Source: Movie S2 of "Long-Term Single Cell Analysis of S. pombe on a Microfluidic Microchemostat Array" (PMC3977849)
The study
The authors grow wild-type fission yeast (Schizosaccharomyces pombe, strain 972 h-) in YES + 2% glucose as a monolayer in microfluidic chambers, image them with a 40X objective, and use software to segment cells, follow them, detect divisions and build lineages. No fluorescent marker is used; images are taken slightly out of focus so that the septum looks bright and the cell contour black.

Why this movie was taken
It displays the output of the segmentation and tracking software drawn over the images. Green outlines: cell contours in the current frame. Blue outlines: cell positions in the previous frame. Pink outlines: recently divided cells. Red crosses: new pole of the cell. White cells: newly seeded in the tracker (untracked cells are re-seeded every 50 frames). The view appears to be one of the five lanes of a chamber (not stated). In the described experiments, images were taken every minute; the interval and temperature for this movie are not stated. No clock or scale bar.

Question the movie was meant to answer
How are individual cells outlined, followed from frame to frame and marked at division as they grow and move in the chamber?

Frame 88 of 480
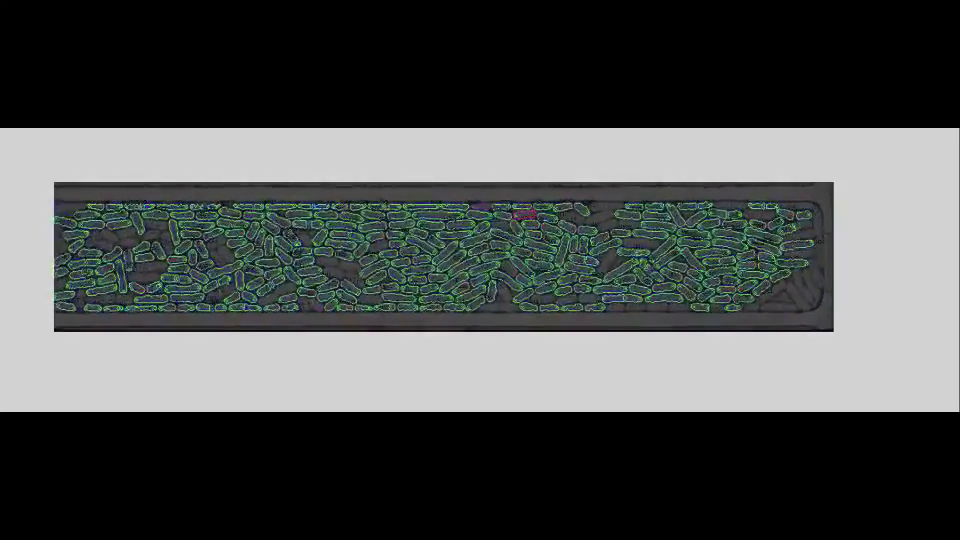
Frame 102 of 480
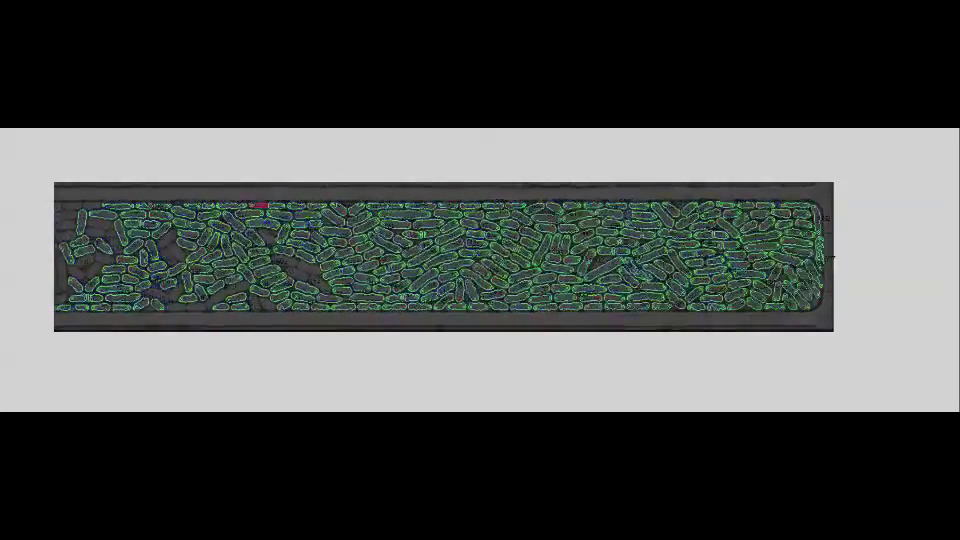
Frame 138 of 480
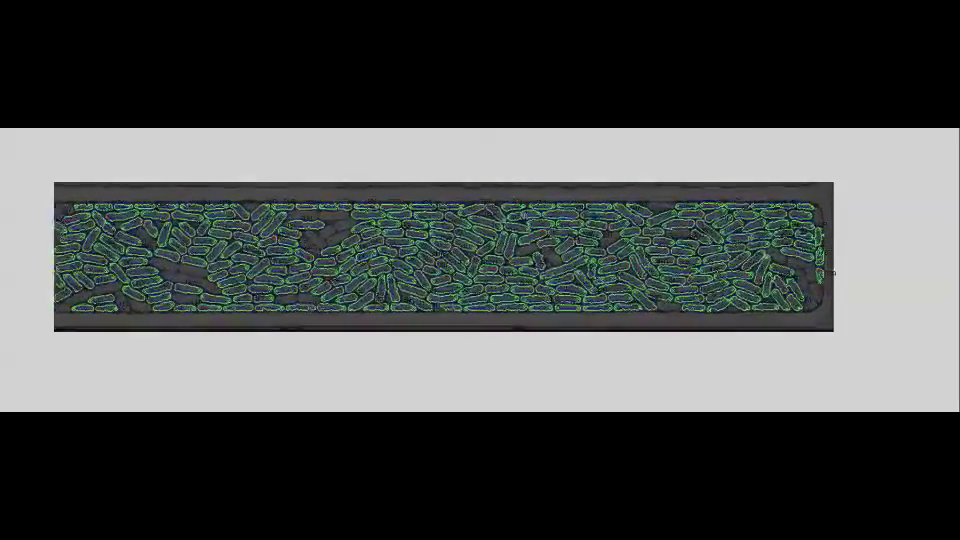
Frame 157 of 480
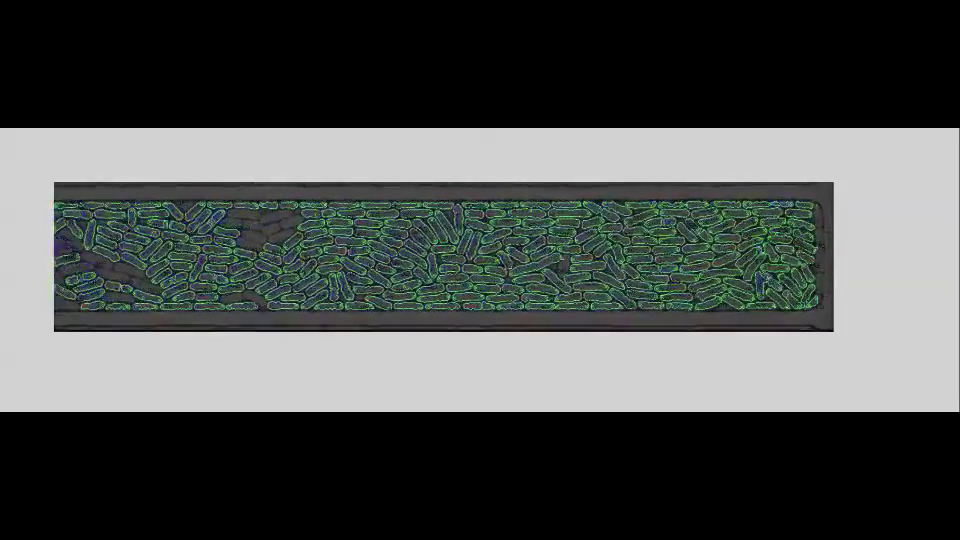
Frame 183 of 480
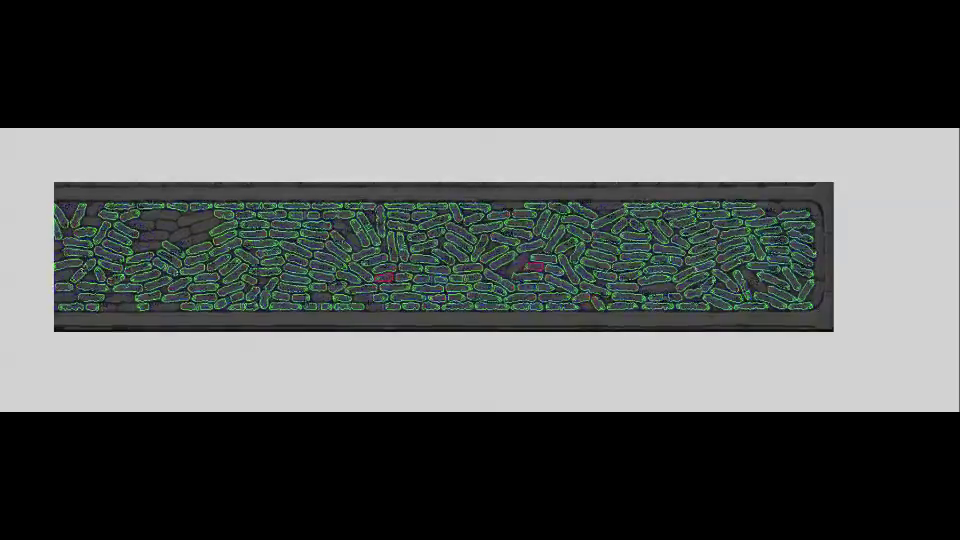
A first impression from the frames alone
Possible waves of partly synchronous division at the closed end, despite an apparently asynchronous lane. Seen: rod length near the closed end seems to rise and fall together. Rods look mostly long up to about frame 69, many are short at 83-110, long rods dominate again around 165-192, short ones at about 233-261, longer ones at 302-316, shorter ones at about 356-397, and long ones again at 438-453, with two adjoining division marks at 466. Inference: the short phases lie roughly 115-145 frames apart, close to the roughly 134-frame doubling in the notes, as expected if most of these cells come from a few founders whose descendants stay loosely in phase. Established: sister and cousin cells have correlated cycle times, so small clonal groups can remain partly synchronous. This would qualify the notes' description of cycling as simply asynchronous and would mean that the lane's outflow is supplied by clonal pulses. The judgement is by eye; blank patches and re-seeding change which cells are measured.

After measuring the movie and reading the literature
Crowded fission yeast lengthen and divide in waves
Fission yeast packed in narrow growth lanes are not fully unsynchronised: in all six lanes measured (one in this movie, five of one chamber in a second) their average length rises and falls about once per cell cycle, and in the five lanes where it could be measured, dividing cells come in pulses too.

Untested first: I did not trace founders, so the cause is inferred, and the second movie is a single chamber.

A crowded lane of fission yeast looks like a mixture of all cycle stages. The first reader suspected that rods next to the closed end lengthen and shorten together. They do, and so does the rest of the lane. Near the closed end mean length peaks around frames 49, 177, 321 and 465; a 138-frame rhythm explains 85% of the smoothed variance. The whole lane, about 281 measured rods, swings with a 136-frame period, over twice as strongly as independent rods would. Outer bands lead by about 20 frames, so the waves do not simply start at the closed end.

The overlay favours tracked rods, so the better test is Movie S1, with a clock and no drawing. Length oscillates in five of five lanes over 18 hours, at 121-132 min per cycle, near the reported on-chip doubling time of 128 min. Septation, scored as a bright stripe across the middle of the rod, pulses in all five lanes 18-24 min after the length peak, and short rods follow at 30 min. That is the order of a real cycle and is hard to get from focus or segmentation, although brightness covaries with length in four lanes.

Why? Cells near the closed end refill the lane, and relatives share timing. A simple simulation shows that descent alone makes waves, but with eleven founding rows usually too small: nine of fifteen observed windows exceed its 95th percentile. Three founding rows, or an aligned start, cover most of the range. Inner regions of the five walled lanes are aligned at 60 min, to a degree chance gives about 2% of the time, and have drifted apart by 1020 min. This suggests a starting alignment kept by descent. Against it, amplitude rises in three of five lanes instead of falling, and whole lanes were not aligned at first. A weak continuing cue is therefore not excluded.

The paper calls its cells unsynchronised and speaks of rapid desynchronisation, though the tree in Fig. 3A stays in loose register and sisters correlate. The nearest outside paper opened describes damped size oscillations in bacterial colonies aligned to founder birth. What remains as new is the population-scale wave in perfused lanes and its duration: a new case of a known kind. In practice, divisions sampled from one such lane are not independent events.

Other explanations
1. Independent founders alone, no starting alignment (about 20%). For: late drift between lanes; 3 founder rows reach the amplitude; rising amplitude in 3 of 5 lanes. Against: inner alignment of 5 lanes, chance about 0.02, one chamber only.
2. Continuing shared cue or coupling (about 15%). For: no general decay over about nine cycles; all 10 lane-pair correlations positive, 0.35-0.83; lanes share the outlet end and medium (Fig. 1B). Against: inner phases diverge late (0.58); locally quiet bands. Washing is every 20 min (Fig. S4), recorded temperature varies about 0.1 C; neither was measured here.
3. Segmentation, focus or overlay artefact (about 2% for S1, somewhat more for details of the main movie). For: in S1 mean brightness correlates with length in 4 of 5 lanes (0.54-0.84) and wall-edge sharpness weakly in all five (0.19-0.41). A crude bright-pixel count gave inconsistent signs. Against: septum and short-rod fractions lag length by 18-24 and 30 min in 5 of 5 lanes, which a common optical error would not give; images at 594 and 780 min differ by eye. The septum score required rods longer than 26 px, so it is not wholly independent of length.
4. Sampling of independent cells: rejected as sole cause; fluctuation is about 2.3 times (main) and 2.5-4 times (S1) that expected, and periodic.
5. A temperature step: temperature is not stated; a single step would not explain a repeated rhythm of constant period.

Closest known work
PMC3977849 (source, opened): sister correlation and one tree in loose register. Differs: calls the population unsynchronised and does not plot length or septation per lane.
PMC10793411 (opened, passages), nearest outside paper: size control gives damped oscillations of size moments and staggered growth in C. glutamicum colonies. Same: phase memory by descent with size control. Differs: bacterium, about 6 generations, colonies aligned by analysis to the founder's birth; no crowded flushed lanes.
Leads read only as abstract openings: PMC7018508 (cycle times correlated to second cousins), PMC10313040 (rapid loss of synchrony), PMC2935372 (metabolic cycling in budding yeast chemostats).
Left as new: population-scale length and septation waves in perfused wild-type fission yeast lanes, lasting 18 h in one chamber. Five searches found none; the search is limited.

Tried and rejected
Small-height watershed over-split rods; absolute thresholds merged rods under the overlay; first ridge version leaked into gaps, replaced by stronger opening. Bright-pixel count as septum measure was unspecific, about 8% of pixels and inconsistent in sign; replaced by a mid-cell stripe score. Noisier simulation with cycle CV 18.5% gave smaller waves, 1.6-2.3% for 11 rows, and was replaced by one closer to the paper. Pink division marks were not counted because tracking losses bias them. Accepted-rod number is strongly anti-correlated with length but is not an independent test, because longer rods leave room for fewer.

